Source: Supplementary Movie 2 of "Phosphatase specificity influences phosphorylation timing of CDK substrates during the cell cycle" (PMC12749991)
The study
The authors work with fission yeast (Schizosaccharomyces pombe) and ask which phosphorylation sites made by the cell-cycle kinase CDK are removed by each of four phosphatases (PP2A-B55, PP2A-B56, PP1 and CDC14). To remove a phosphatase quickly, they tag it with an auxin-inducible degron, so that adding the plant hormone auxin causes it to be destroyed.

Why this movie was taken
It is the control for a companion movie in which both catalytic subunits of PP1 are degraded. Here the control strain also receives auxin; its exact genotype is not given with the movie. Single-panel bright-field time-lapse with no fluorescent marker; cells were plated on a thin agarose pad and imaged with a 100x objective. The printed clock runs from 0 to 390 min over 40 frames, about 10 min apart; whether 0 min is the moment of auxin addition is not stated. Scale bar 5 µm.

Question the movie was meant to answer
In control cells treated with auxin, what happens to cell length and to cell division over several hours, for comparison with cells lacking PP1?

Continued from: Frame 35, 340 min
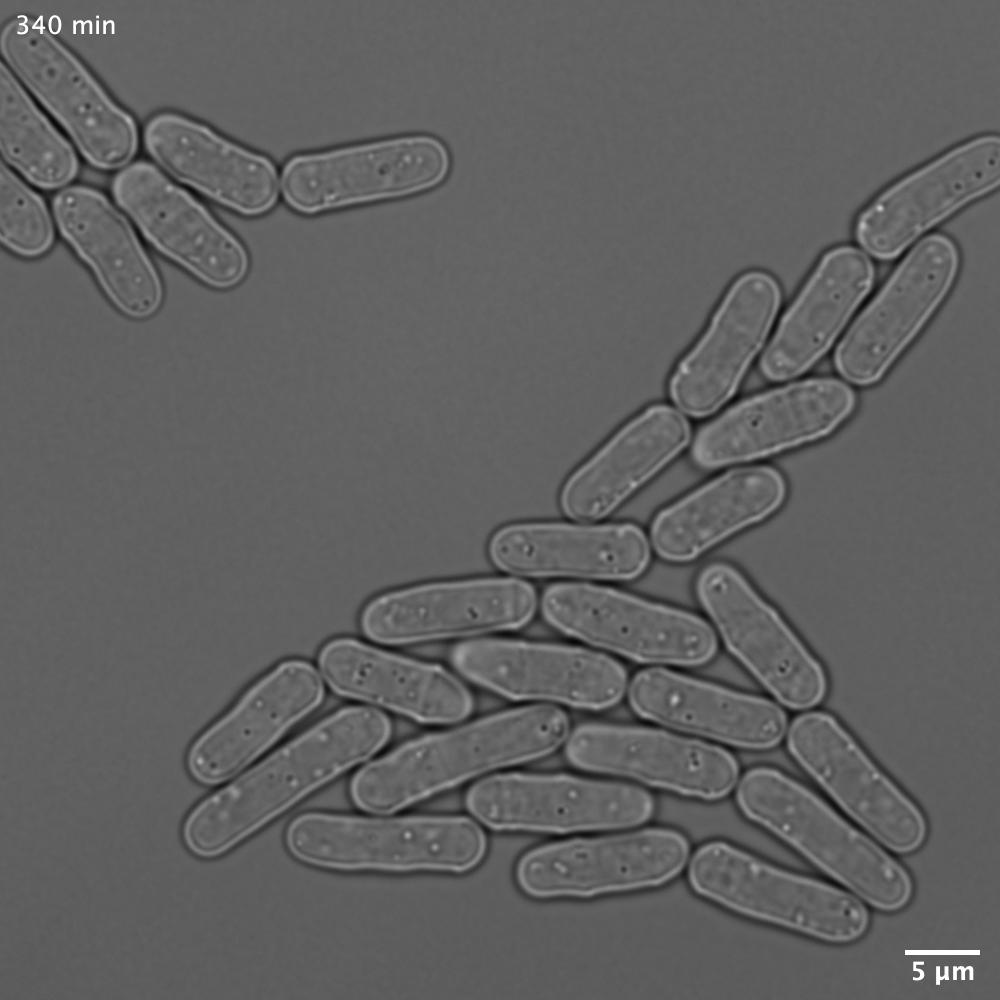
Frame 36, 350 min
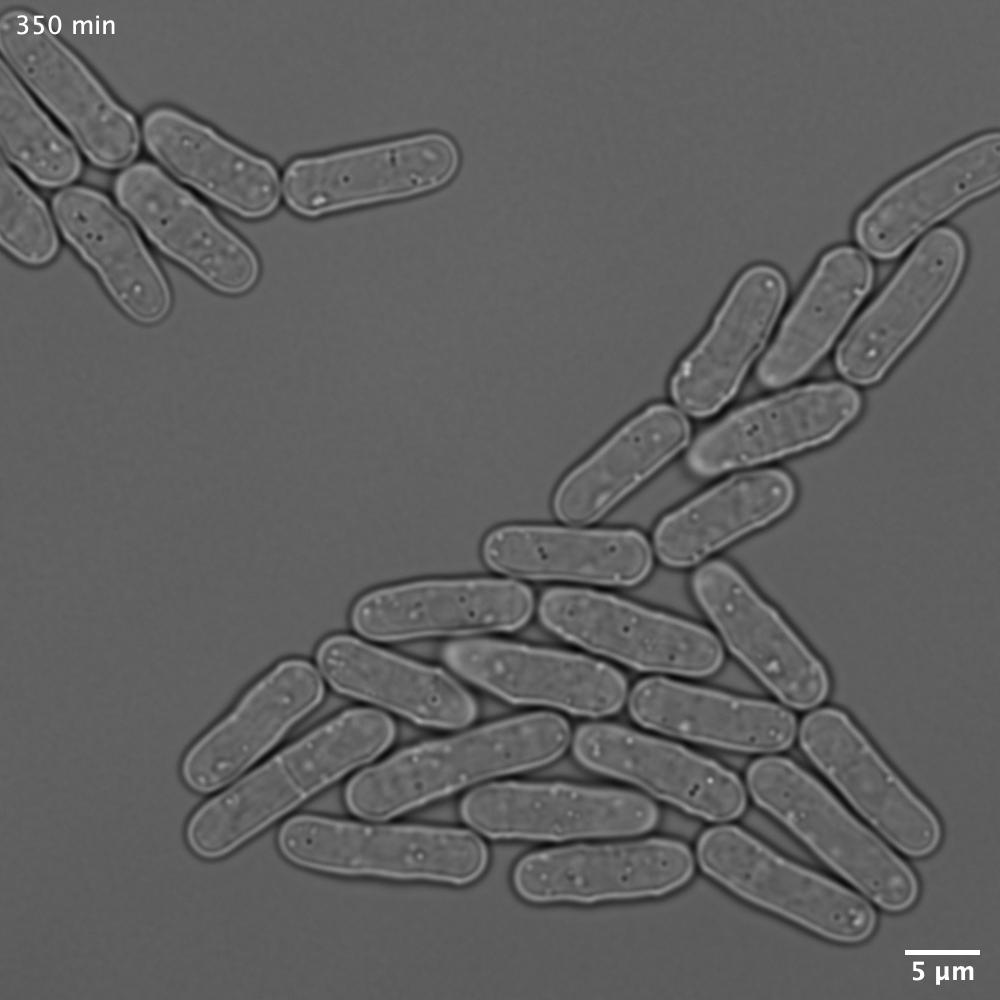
The third division wave opens as the longest lower-group cell enters cytokinesis. It has stayed near 16 µm over the last 10 min, and a thin, complete-looking septum now crosses almost exactly midcell. This is about 130 min after its presumed birth septum, so it was not arrested. At 340 min I thought it had not been in mitosis for long, but a septum this soon means that it was probably already well into mitosis, perhaps with an assembled ring.

The other cells remain in tip growth, mostly adding about 0.3-0.7 µm, and the 31 bodies are unchanged because the septated halves are still joined. The neighbour that lost its cross-band reaches about 15.7 µm without a partition, so it will probably septate next. The faint off-centre bands in shorter cells have largely faded, which again argues against septa; if they are birth scars, their visibility depends on focus. Prolonged auxin exposure has thus not blocked entry into a third round of cytokinesis.

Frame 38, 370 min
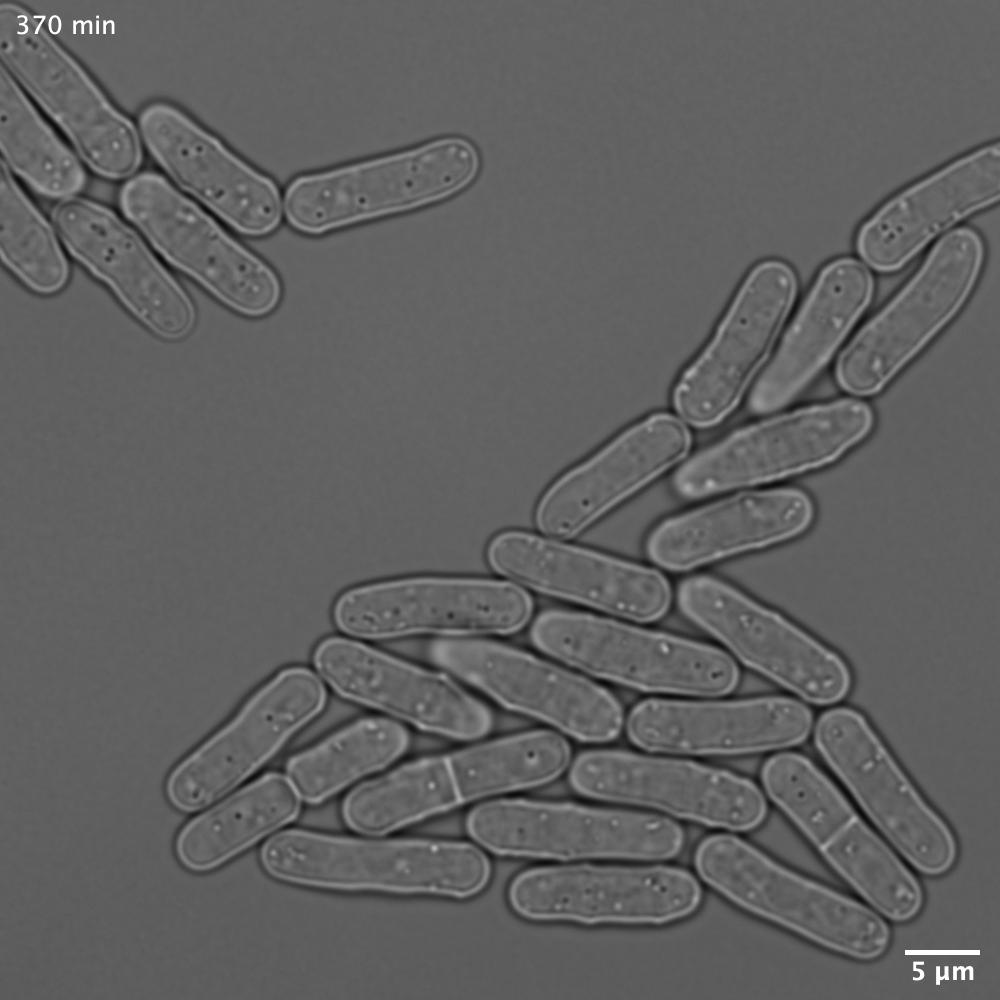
The third division wave spreads through the lower group as one cell finishes cytokinesis and two more begin it. The 16 µm cell's septum is sharp at 360 min and has split by 370 min, again about 20 min after it appeared. Its daughters, about 8.5-9 µm long and still touching, have rounded new ends, and the count rises to 32.

The neighbour that lost its cross-band has septated, as predicted. Its partition is faint at 360 min and sharp at 370 min, near midcell, with length held near 15.5-16 µm. A third cell follows the same course in the same frames after stopping at only about 14 µm, so division length again varies modestly between relatives.

The other cells remain in tip growth, many adding about 1-1.5 µm. One lower-group cell reaches about 15.3 µm and three others about 14-14.5 µm without septa, so they probably divide next. Under continued auxin, the third round repeats the earlier size range and separation time, with no sign of cumulative harm.

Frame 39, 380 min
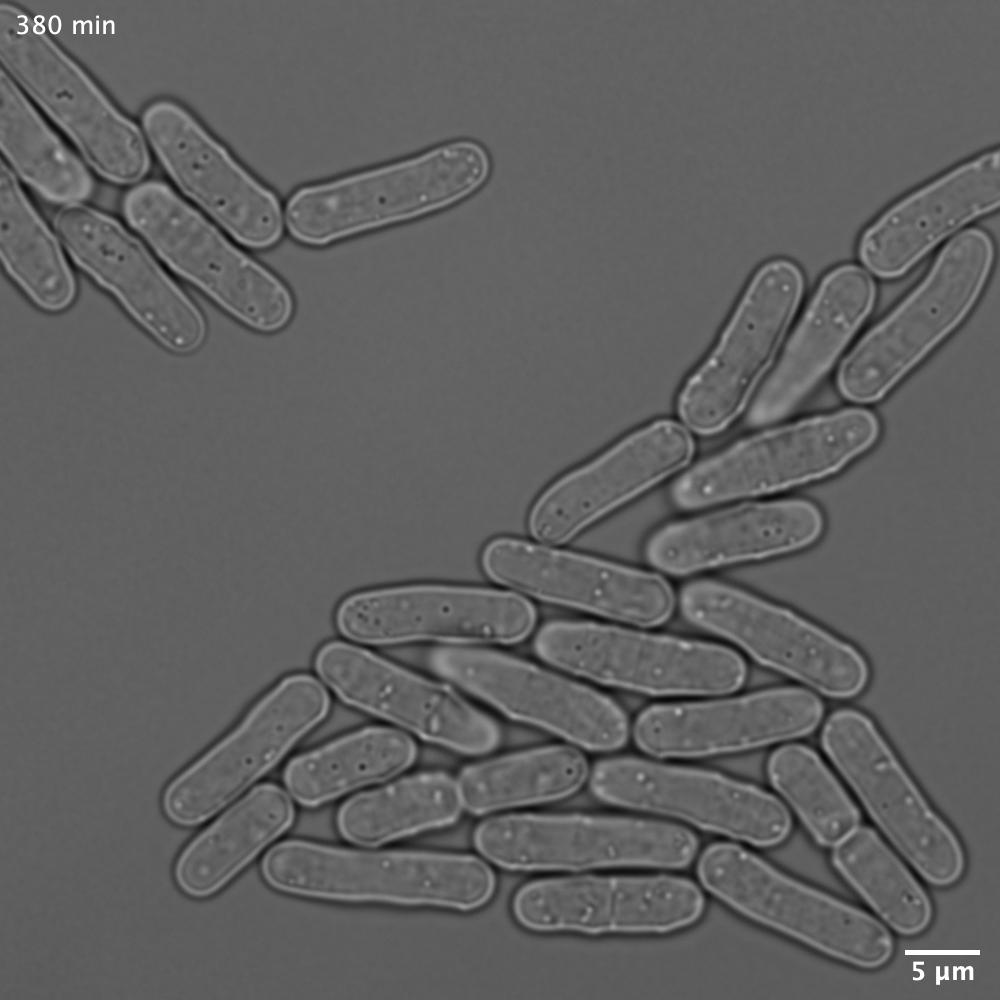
Two more third-wave cells complete cytokinesis: both septa that were sharp at 370 min have split, about 20 min after first appearing. The four daughters, about 7.5-9 µm long, meet at narrow junctions with rounded new ends, and the count rises to 34. One pair is now kinked at its junction, again consistent with turgor acting once the septum edge is digested.

The next likely septum is not where I predicted. A lower-group cell only about 12.5 µm long, which gained almost no length, now shows a faint line at midcell. If it sharpens, this cell is dividing below the earlier 14-16.5 µm range, whereas the 15.3 µm cell has reached about 15.5 µm without a partition, further weakening a strict length order. An off-centre band in a partly tilted cell could be a scar or a focus effect.

Most other cells gain about 0.2-0.6 µm. Auxin-treated cells still separate on schedule.

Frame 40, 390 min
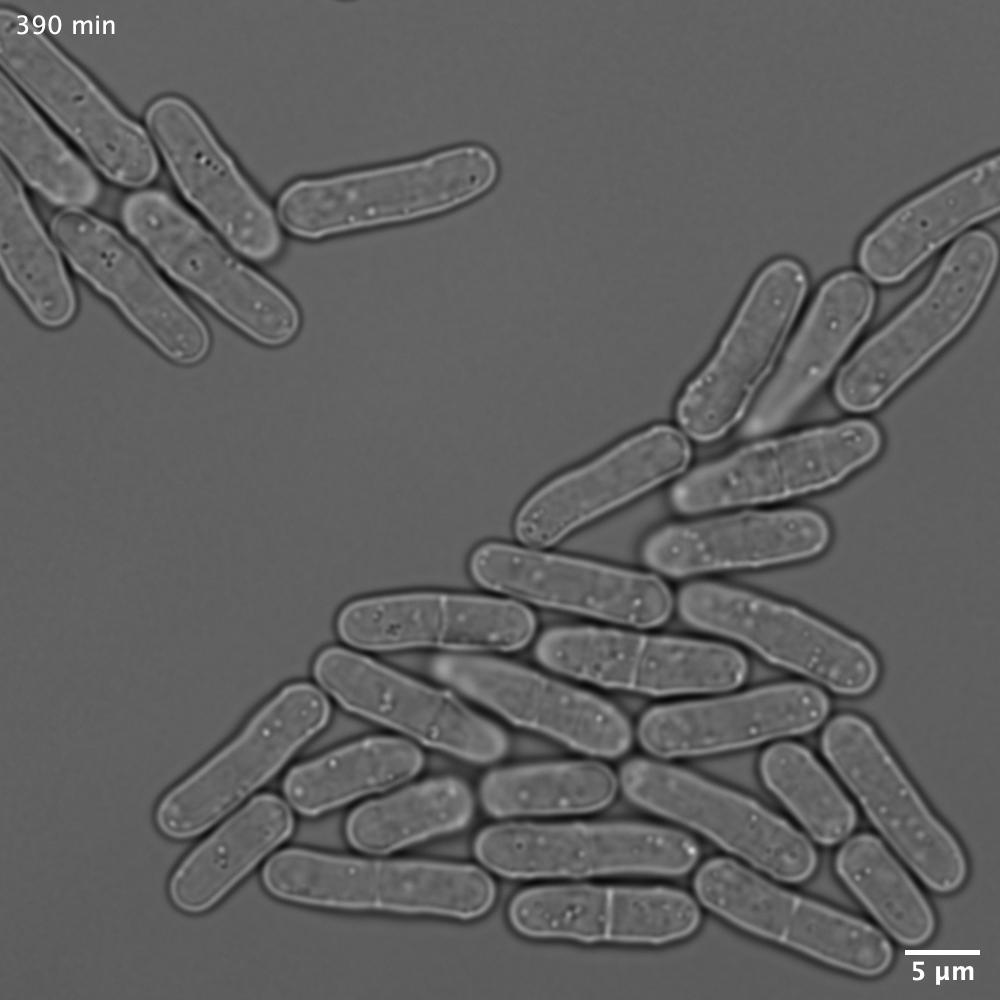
The third division wave accelerates at the end of the movie. The line in the cell of about 12.5 µm has sharpened into a true midcell septum, and five more lower-group cells show new ones. These include the cell of about 15.5 µm I had expected next, though its septum is still faint. The septating cells hold nearly constant length, consistent with wall synthesis shifting from the tips to midcell.

They septate at about 12.5-15.5 µm, so the smallest fall below the earlier range. The shortest is not dividing early, however. Its mother septated at 240 min, so about 140 min separate the two septa, and its sister of about 14 µm septates only 10 min later. It is short because it has grown more slowly, which fits a time-dependent push into mitosis alongside size, as proposed for the cyclin Cdc13 in other work [PMC13008265]. Crowding or nutrient depletion could also lower the threshold, but most of these cells divide at ordinary lengths.

The off-centre band in the tilted cell sits at a wall ridge and the cell still elongates, so it is more likely a scar than a septum. One outlying chain cell of about 14.5 µm has stopped elongating and shows a very faint midcell line that may be another septum; the other outlying cells mostly keep growing. The newest daughters have come apart with rounded ends, no septum splits, and about 34 bodies remain. Across 390 min, auxin-treated control cells grow, septate and separate repeatedly without visible lysis or arrest, although without untreated cells a mild effect cannot be excluded.

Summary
Fission yeast elongate at their tips, stop near a characteristic length, build a midcell septum and digest it to free two daughters. Seven cells are present at 0 min, mostly near birth size (about 8-9 µm). The one long cell septates by 10 min and divides by 30 min. All eight resulting cells then grow and divide between 100 and 160 min.

The fifteen followed daughters septate in a second wave from 220 to 290 min, at about 13.5-16.5 µm, and have all separated by 320 min. A third wave opens at 350 min in the lower group and is still under way at 390 min, with about 34 bodies visible. Septum to splitting usually takes about 20 min, occasionally 30, and daughters soon resume elongation.

Where wall scars allow a reading, most cells grow mainly from the old end, while the longest first-wave cell extends at both ends. Tip growth and septation alternate, as expected if actin and wall synthases move between tips and midcell. Turgor probably drives the abrupt separation.

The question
Control cells under auxin cycle between about 8-9 and mostly 14-16 µm and divide repeatedly at intervals of roughly 110-160 min, with no visible arrest, lysis, progressive elongation or lasting septation failure. Mean length at septation is about 15 µm in the first two waves and 14.5 µm in the unfinished third, with overlapping ranges. The frames at 0, 200, 290, 330 and 390 min show birth-sized cells, growth, septation, renewed growth and a third round of septation.

The contrast with the companion movie is stark. Its five fully visible PP1-degraded cells gain only about 0.4-0.9 µm in 390 min, become slightly wider, and none divides. They barely grow even in the first 40 min, when control cells gain 1.5-3 µm, so PP1 was probably already depleted at 0 min.

The movie answers clearly for length and division of this strain over 390 min. It answers only partly whether auxin is harmless: there are no untreated cells, and the genotype and time of auxin addition are not given. Mitosis and phosphorylation are not visible, and some cells leave view.

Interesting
1. Two third-wave cells septate at only about 12.5-13 µm (380-390 min). The shorter one is not early: about 140 min separate its septum from its mother's, and its sister, at about 14 µm, septates 10 min later. It is short because it grew more slowly, which suggests a time-dependent input as well as size. Crowding or nutrient depletion may explain the slow growth or lower the threshold. I am fairly sure of the lengths and timing, unsure of the cause. Imaging at several densities, with perfused medium and a Cdc13 reporter, would test it.

2. Length does not strictly predict division order. At 240 min a shorter sister septates first, and at 380 min a 12.5 µm cell precedes one of 15.5 µm. Fission yeast sense surface area through Cdr2 in other work [PMC3956294], but these cells are nearly equal in width (about 3.5 µm), so surface area gives the same wrong order. Variation in Cdc25, Cdc13 or growth history is more likely, though this is a guess. Imaging these regulators with a nuclear marker in sister pairs would test it.

3. The late divider septates off centre (about 45:55, 290 min) and takes about 30 min to split. Its nucleus may have been displaced, and slow splitting may be unrelated, since another cell with no noted offset was also slow. The asymmetry is clear, the cause a guess. Imaging nucleus, Mid1 and the glucanase Eng1 would help.

